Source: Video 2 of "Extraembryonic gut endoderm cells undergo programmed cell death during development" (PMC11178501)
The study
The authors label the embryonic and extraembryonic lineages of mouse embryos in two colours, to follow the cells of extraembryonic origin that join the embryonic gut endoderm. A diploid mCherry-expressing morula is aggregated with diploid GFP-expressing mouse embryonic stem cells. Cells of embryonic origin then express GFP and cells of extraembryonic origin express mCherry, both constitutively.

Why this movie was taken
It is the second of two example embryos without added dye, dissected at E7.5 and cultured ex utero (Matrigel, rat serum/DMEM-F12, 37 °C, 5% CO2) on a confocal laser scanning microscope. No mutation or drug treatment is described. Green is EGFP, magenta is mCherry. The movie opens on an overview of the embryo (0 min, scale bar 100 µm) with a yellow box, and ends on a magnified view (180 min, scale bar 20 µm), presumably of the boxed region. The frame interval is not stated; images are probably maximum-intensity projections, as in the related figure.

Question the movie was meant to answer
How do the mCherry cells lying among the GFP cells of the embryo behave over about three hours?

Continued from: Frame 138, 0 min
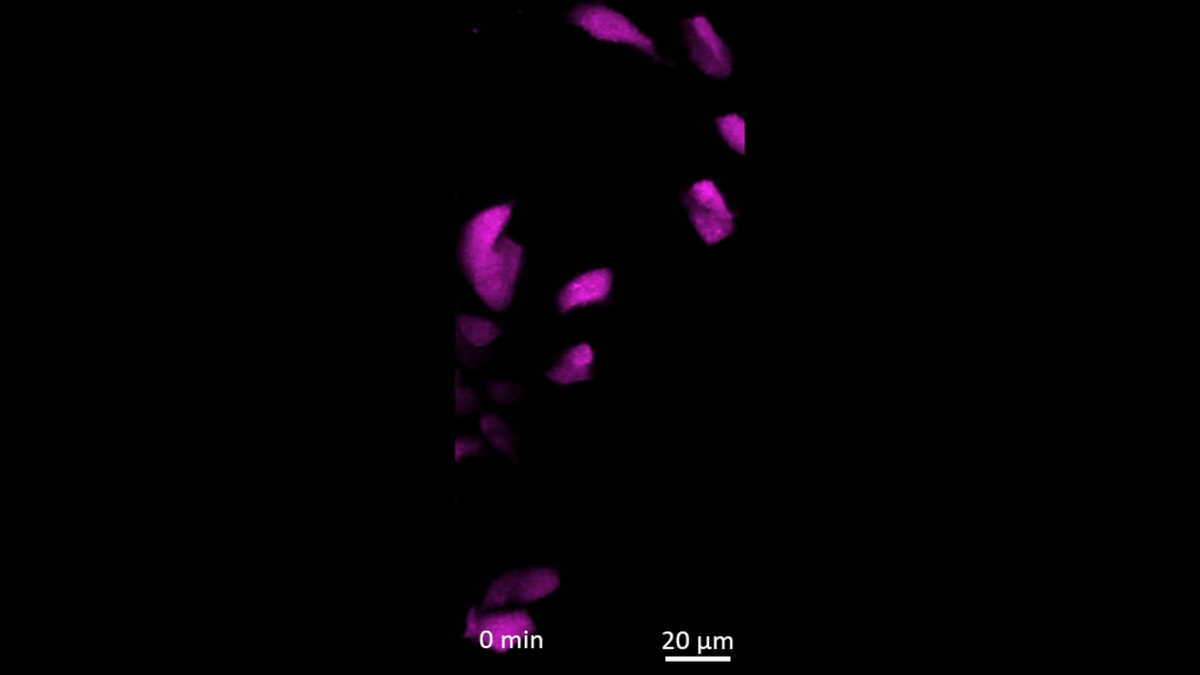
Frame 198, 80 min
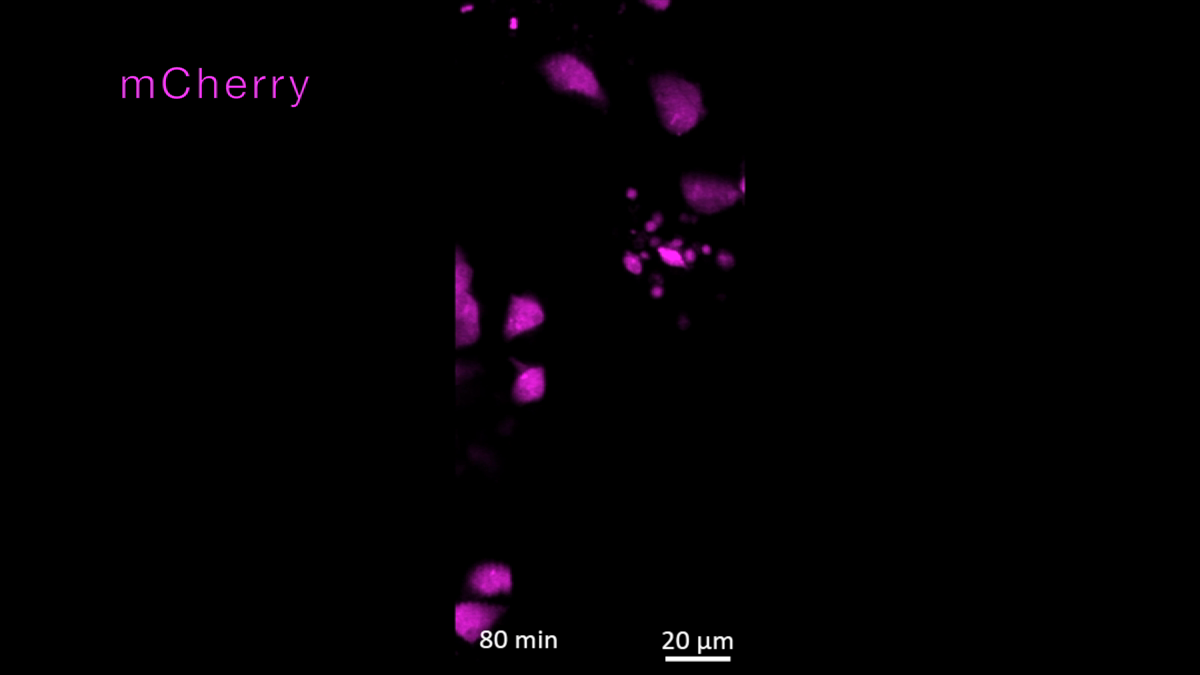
One boxed mCherry cell goes from whole to fragmented between 20 and 40 min, then its remnants disperse. At 20 min it is still angular with no clear blebs; by 40 min a bright compact core sits among small round bodies, as expected of apoptosis with condensation and blebbing. This rules out old debris beside a healthy cell. The core remains the largest piece at 60 min and is smaller and angular by 80 min.

The bodies spread from roughly 20 to 40 µm across, wider than the original cell. Several EGFP neighbours may have engulfed them and carried them apart, but EGFP is not shown here.

The adjacent mCherry cell stays whole, so contact with a dying cell does not kill it at once. A bright piece appears at the box's edge on its outer side by 80 min; in the overview this belongs to the next mCherry cell outward, which is shrinking and probably starting to die.

Survivors change shape, one extending a thin process by 80 min, and none visibly divides. They shift roughly 10–20 µm medially or tailward. Part of this is a shift shared by the whole embryo, and the rest fits tissue folding; dim cells near the opening fade, perhaps as they sink.

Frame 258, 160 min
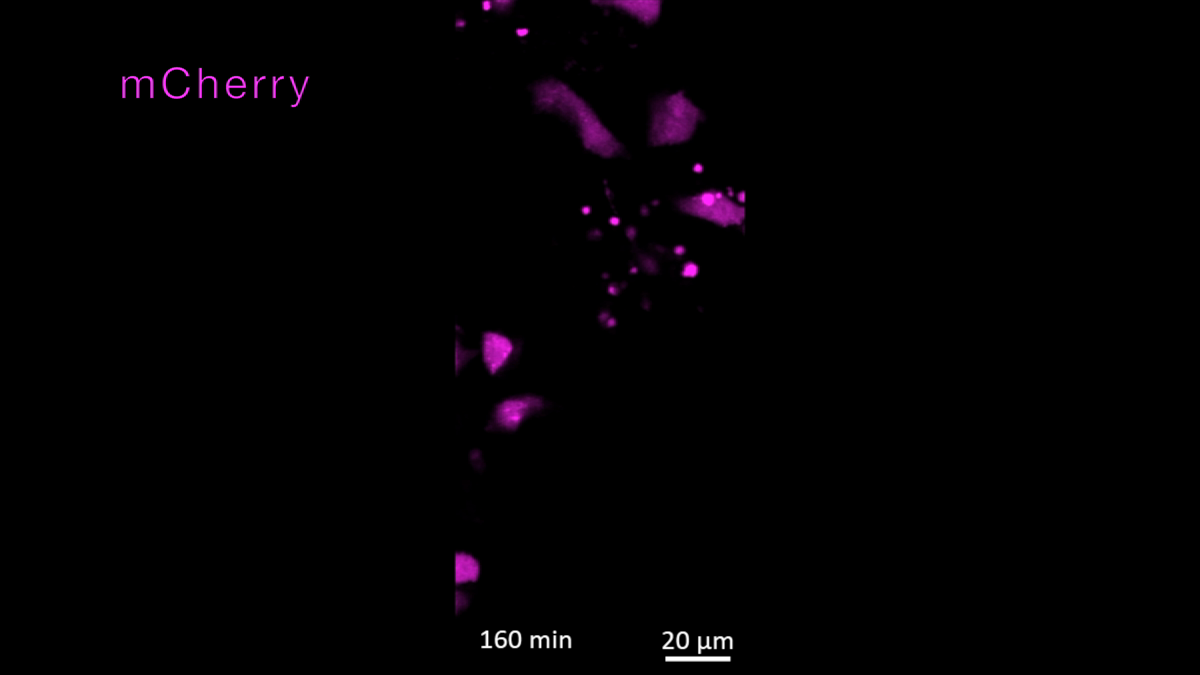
The dying cell's last recognizable part, its core, disappears while its fragments scatter. By 100 min the core stretches into a thin process, which becomes beaded by 120 min, and by 160 min only a faint smear remains. Apoptotic monocytes make beaded protrusions that shed bodies, although the epithelial lines tested did not (PMC4490561), so neighbours pulling on the remnant could equally draw it out. Round bodies, now spread over about 45 µm, stay bright as the core fades, fitting mCherry held in several engulfing neighbours, with EGFP not shown to test this.

The mCherry cell next to the debris keeps its outline but gains bright spots from 120 min and a distinct round body by 160 min. A second mCherry cell is breaking up on its outer side: a dim lobed patch at the box's edge at 120 min becomes small specks by 140–160 min. The spots could therefore come from either dead cell, engulfed or merely overlying, and early blebbing remains possible.

Other survivors remodel without visibly dividing: the anterior cell, which had shortened to about 21 µm by 80 min, lengthens to about 35 µm. Medial cells move 10–15 µm together and some cross the box's edge, so cells lost from the box are not necessarily dying or sinking.

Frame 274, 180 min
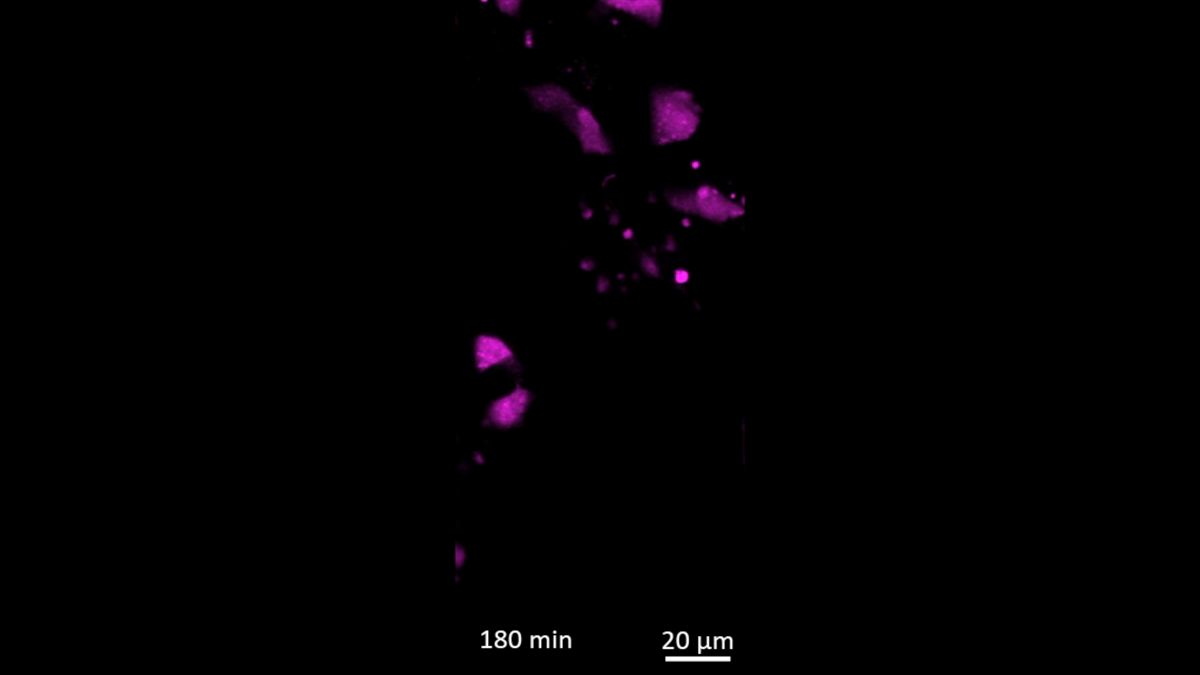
The dead cell's remnants are now fading, so clearance seems to be overtaking fragmentation. Many round bodies that were bright at 160 min are dim or gone by 180 min, and the debris loses about a quarter of its total mCherry signal while the medial survivors keep theirs; one body stays intensely bright. This fits digestion at different rates in several engulfing neighbours, but some bodies may have left the imaged depth.

The mCherry cell beside the debris keeps its outline and its round body rather than breaking up. This favours engulfed or overlying debris over early blebbing, though a slower death remains possible.

The two medial survivors change shape and turn fine processes toward each other, curving around a dark space probably occupied by an unlabelled EGFP cell. Such remodelling fits living cells adjusting contacts within the epithelium. A cell farther tailward slides medially past the box's edge, again a loss from view rather than a death.

The anterior cell now has distinct bright and dim halves, so its long shape may reflect two overlapping cells.

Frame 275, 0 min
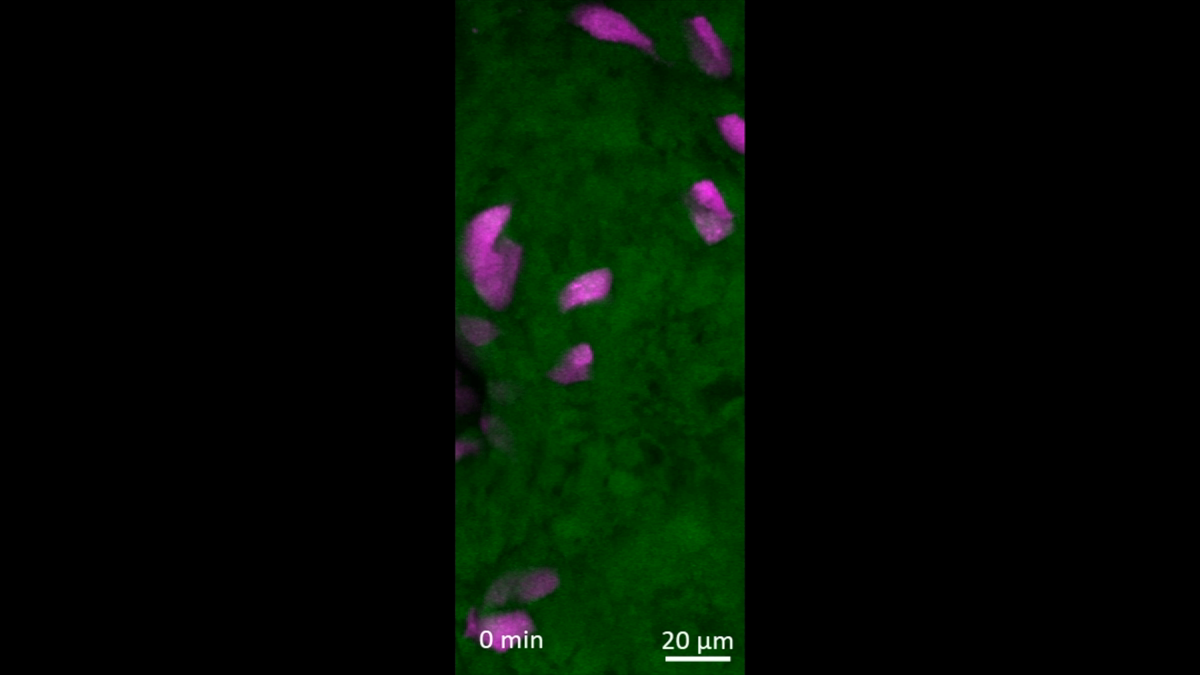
The embryo has not repaired itself: the movie returns to 0 min with EGFP shown, so the whole mCherry cells precede the death and clearance already described. EGFP-expressing tissue of embryonic origin fills the spaces between these cells, supporting extraembryonic descendants dispersed singly or in small groups, as intercalation would produce. The main EGFP-poor area is beside the presumed foregut opening, and the dim mCherry cells at its edge fit a surface curving into the recess.

The cell that later fragments has no specks around it, but a sharp oblique edge divides it into bright and dim halves. It may be two overlapping cells, in which case the debris need not all come from one cell.

EGFP also overlaps intact mCherry cells, probably because tissue at other depths is projected together. Overlap with specks is therefore weak evidence for engulfment, and underlying EGFP tissue could hide a break in the sheet.

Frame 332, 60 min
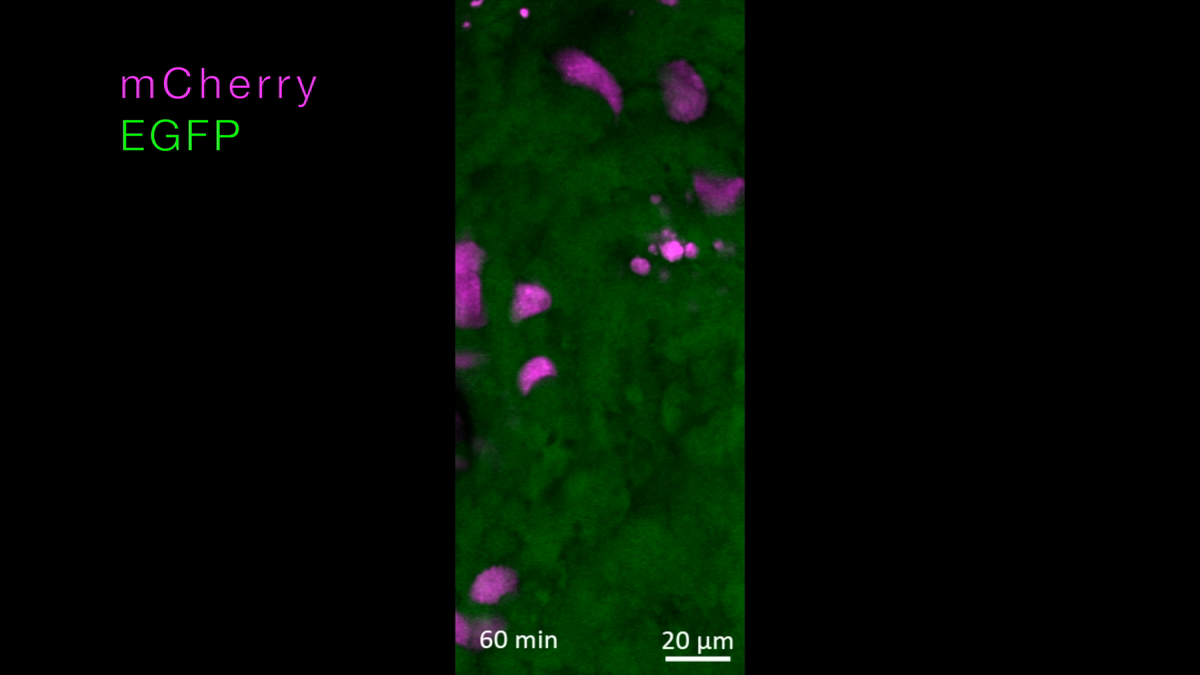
EGFP tissue stays continuous around an mCherry cell as it dies, so the death leaves no visible hole, although underlying tissue could mask a small breach. The cell is still whole at 20 min, but by 40 min it is a bright condensed core with blebs, and by 60 min the core is smaller and the round bodies span about 25 µm. They also travel with the surrounding cells, as expected if EGFP neighbours hold them. By 20 min the two halves I noted blend within one outline of unchanged area, which weakens my two-cell suggestion.

A medial mCherry cell dims and looks speckled at 20 min yet is compact and sharp-edged by 40 min, so such a change alone does not mark dying; depth probably contributes. The next cell tailward becomes a crescent around an EGFP-filled hollow, probably moulded by a neighbour.

Anterior cells move about 15 µm, mainly tailward, while medial cells move 10–18 µm, mainly toward the midline. The trunk and opposite flank also shift about 5–10 µm in that lateral direction, away from the midline on the opposite side, so roughly half of the medial movement is probably whole-embryo drift or rotation. The remainder, together with the tailward movement, fits folding around the opening. Specks at the anterior edge probably move into view with it.

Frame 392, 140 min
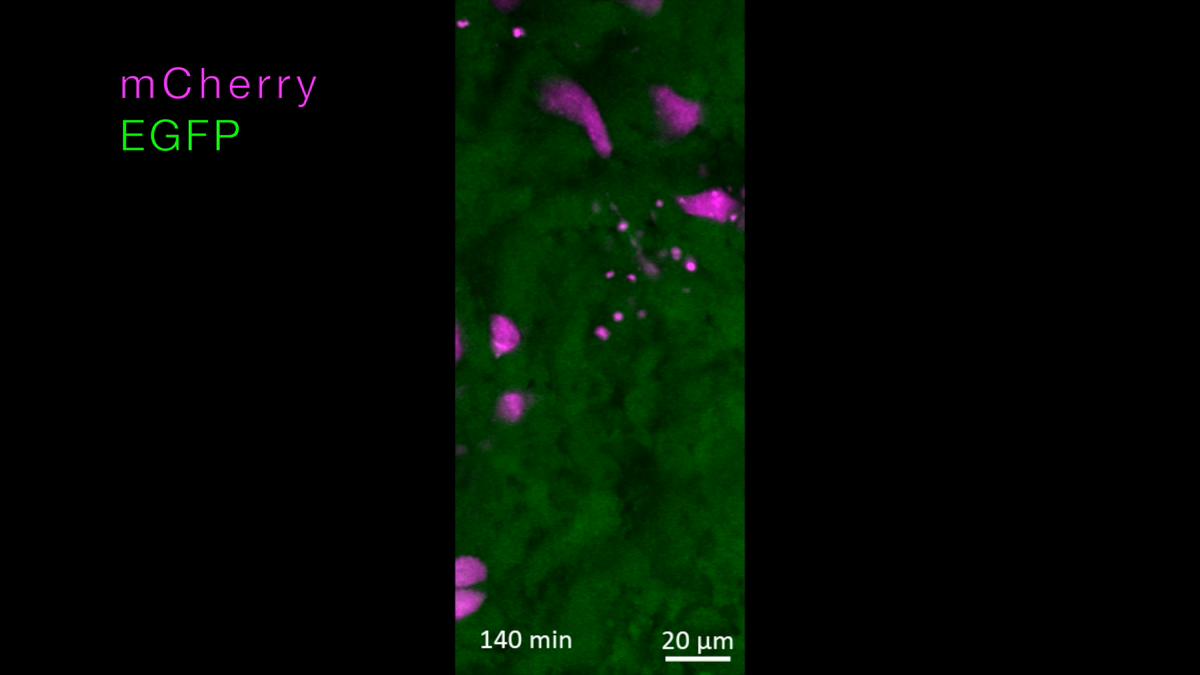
The dead cell's remains are being dispersed through EGFP tissue that shows no visible hole, probably as several neighbours take up separate pieces. The core draws out into a thin, beaded strand between 80 and 120 min and is a faint smear by 140 min. The core shifts only about 8 µm, but the round bodies spread headward and tailward until they span about 40 µm. Shared tissue movement therefore cannot explain their scatter. In other early embryos, epithelial cells push apoptotic bodies about with arm-like protrusions before engulfing them, which could act here too; no EGFP outline around a body confirms uptake.

The crescent-shaped mCherry cell becomes compact by 80 min, so any moulding by a neighbour was brief.

Anterior survivors move up to 10 µm tailward, while the tailward pair shifts medially and slightly headward, reinforcing the folding interpretation. That pair comes to lie side by side, but both cells were already present at 60 min, so this is not division.

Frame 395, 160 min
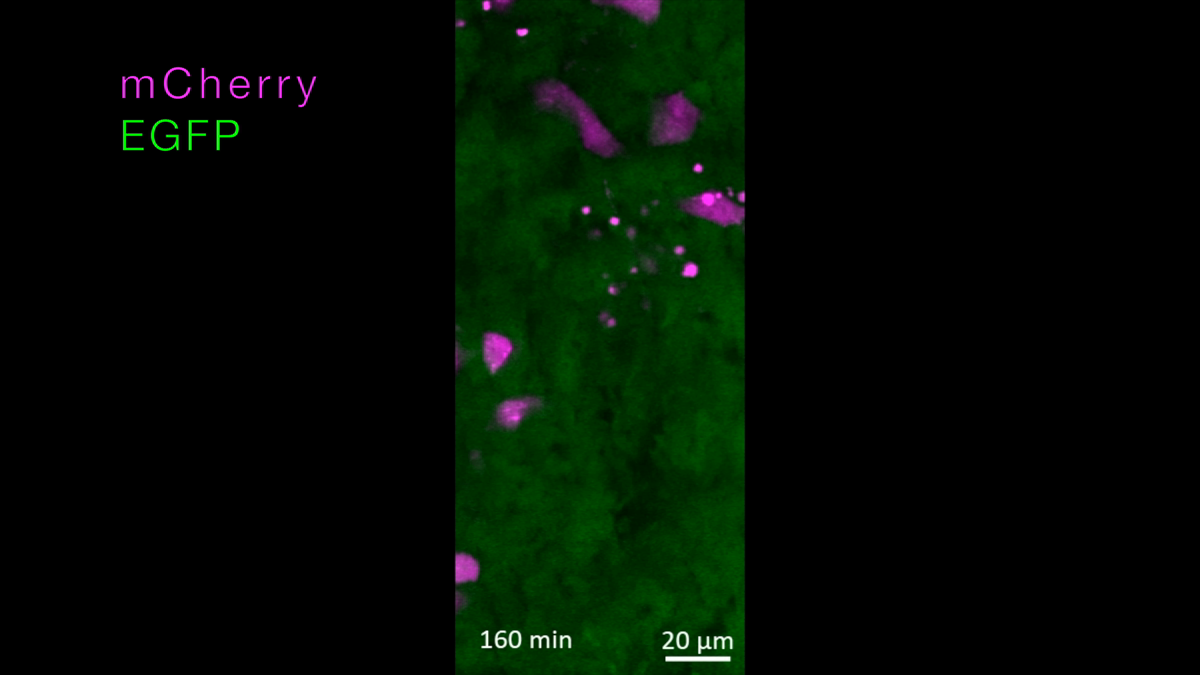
Neighbouring cells may be sorting the dead cell's remains, because the pieces no longer move as one. The last beaded strand has all but vanished, leaving a faint thread and smear among separate round bodies. The tailward bodies appear to move roughly 3–8 µm headward while the surrounding EGFP tissue barely moves and the nearby medial mCherry cell moves about 5 µm tailward. Uptake by different EGFP cells, or pushing by them, could do this, but similar bodies cannot be matched with certainty across 20 min, and no EGFP rim shows which cells hold them.

The mCherry cell beside the debris exchanges scattered bright spots for one round body about 4–5 µm wide at its headward edge, and more specks lie at its outer edge, where a second mCherry cell has broken up. Engulfed pieces may have fused into one phagosome, but a fragment from either dead cell lying on it would look similar. The cell keeps a tapered outline, so it is not clearly dying.

A body just headward of it brightens from barely visible, probably by a change in depth, so brightness alone is a weak guide to digestion.

Anterior survivors also dim while staying whole, and the tailward pair slips farther past the box's medial edge.

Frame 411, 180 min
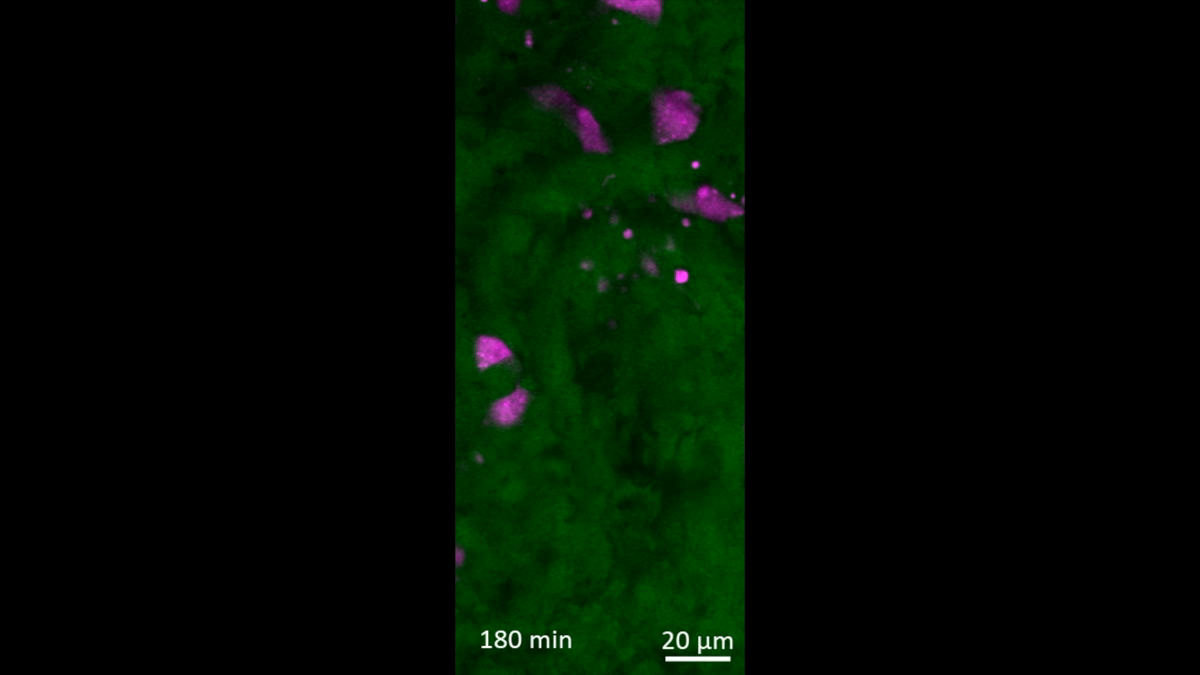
Within about three hours, this patch of gut endoderm has reduced one mCherry cell to scattered remnants while keeping most of its mCherry neighbours whole. Between 160 and 180 min many small bodies dim and the last thread shortens to a tiny curl, yet one body stays intensely bright. This fits digestion at different stages in separate EGFP neighbours, with depth changes contributing. EGFP tissue remains visible throughout the debris field, but uptake itself is still unresolved.

The medial mCherry pair curves around a space that contains EGFP, supporting my guess that an embryonic cell sits between them, although the signal could come from beneath. The mCherry cell beside the debris keeps its round body, now dimmer, and extends a faint tapered end medially, more like a living cell than a blebbing one.

One anterior survivor brightens again, so its earlier dimming was probably a depth change rather than decline. The tailward pair almost leaves the box medially, again showing that a cell lost from view need not be dead.

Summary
The early gut endoderm here is a mosaic: single extraembryonic-derived mCherry cells lie within EGFP tissue of embryonic origin, bordered by continuous mCherry extraembryonic tissue. At 0 min many mCherry cells are whole, while specks around the presumed foregut opening suggest earlier deaths. A group on the flank opposite the box fragments by 20 min, and mCherry bodies beside and ahead of the opening break up by 40–60 min. One boxed cell is whole at 20 min, a condensed core with blebs at 40 min, and a beaded strand by 120 min. Its pieces spread over roughly 40–45 µm, and by 180 min their total mCherry signal is about half that at 80 min. A second cell, just outside the box, is whole at 60 min, half its size at 80 min and a dense round body with specks by 140 min. This fits apoptosis followed by uptake into neighbours, although no death marker or engulfing membrane is shown. EGFP tissue shows no visible hole, but projection could hide one. Meanwhile the opening's anterior lip moves tailward. Boxed cells move toward the opening, partly with a shift of the whole embryo and partly, probably, through folding. Most other boxed cells and many trunk and midline cells persist, changing shape without visible division.

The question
The mCherry cells have different fates: some fragment, whereas many stay whole and move with surrounding tissue. The movie answers this partly. The overview at 0, 20, 40, 60 and 80 min shows deaths at separate sites. The magnified views at 20, 40, 60, 140 and 180 min show condensation, blebbing and dispersal of one boxed cell, and the 180 min view shows surviving neighbours. Apoptosis, engulfment and digestion remain inferences here. The authors' LysoTracker movie of another embryo supports acidification: an mCherry cell fragments by 20 min, its pieces gain LysoTracker signal from about 60 min, and intact mCherry cells nearby do not. It does not show which cells hold the pieces. Single remnants fade and brighten repeatedly, so brightness alone does not prove clearance. Because EGFP cells are densely packed, their deaths could go unseen, so the movie cannot show that extraembryonic ancestry raises the risk. Three hours also cannot show whether the survivors last, and culture or imaging stress could contribute.

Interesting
First, the remains scatter well beyond the original cell, while the EGFP tissue around them moves together. Several neighbours may push or share the debris, as epithelial arms do in zebrafish embryos (PMC13522565). I am confident of the scatter, moderately so of the cause. Mosaic membrane labels, a phosphatidylserine sensor and lysosomal dye, imaged every minute or two in 3D, would test it.

Second, specks concentrate around and ahead of the foregut opening, while the midline strip and trunk keep many whole cells. Elimination may depend on region or run earlier anteriorly. The pattern is clear in this embryo, but slow clearance or tissue movement could produce it. A caspase reporter in both lineages, mapped across staged embryos, would separate these.

Third, the mCherry cell between the two dead cells gains bright spots, then one round body, and keeps its outline. On the opposite flank a bright body likewise lies on a dim mCherry cell for at least 20 min and then sits beside it, the cell still whole. Extraembryonic descendants may themselves handle dead relatives, but overlying debris would look the same, so confidence is low. Photoconverting a dying cell, then 3D imaging with a membrane label, could trace transfer.

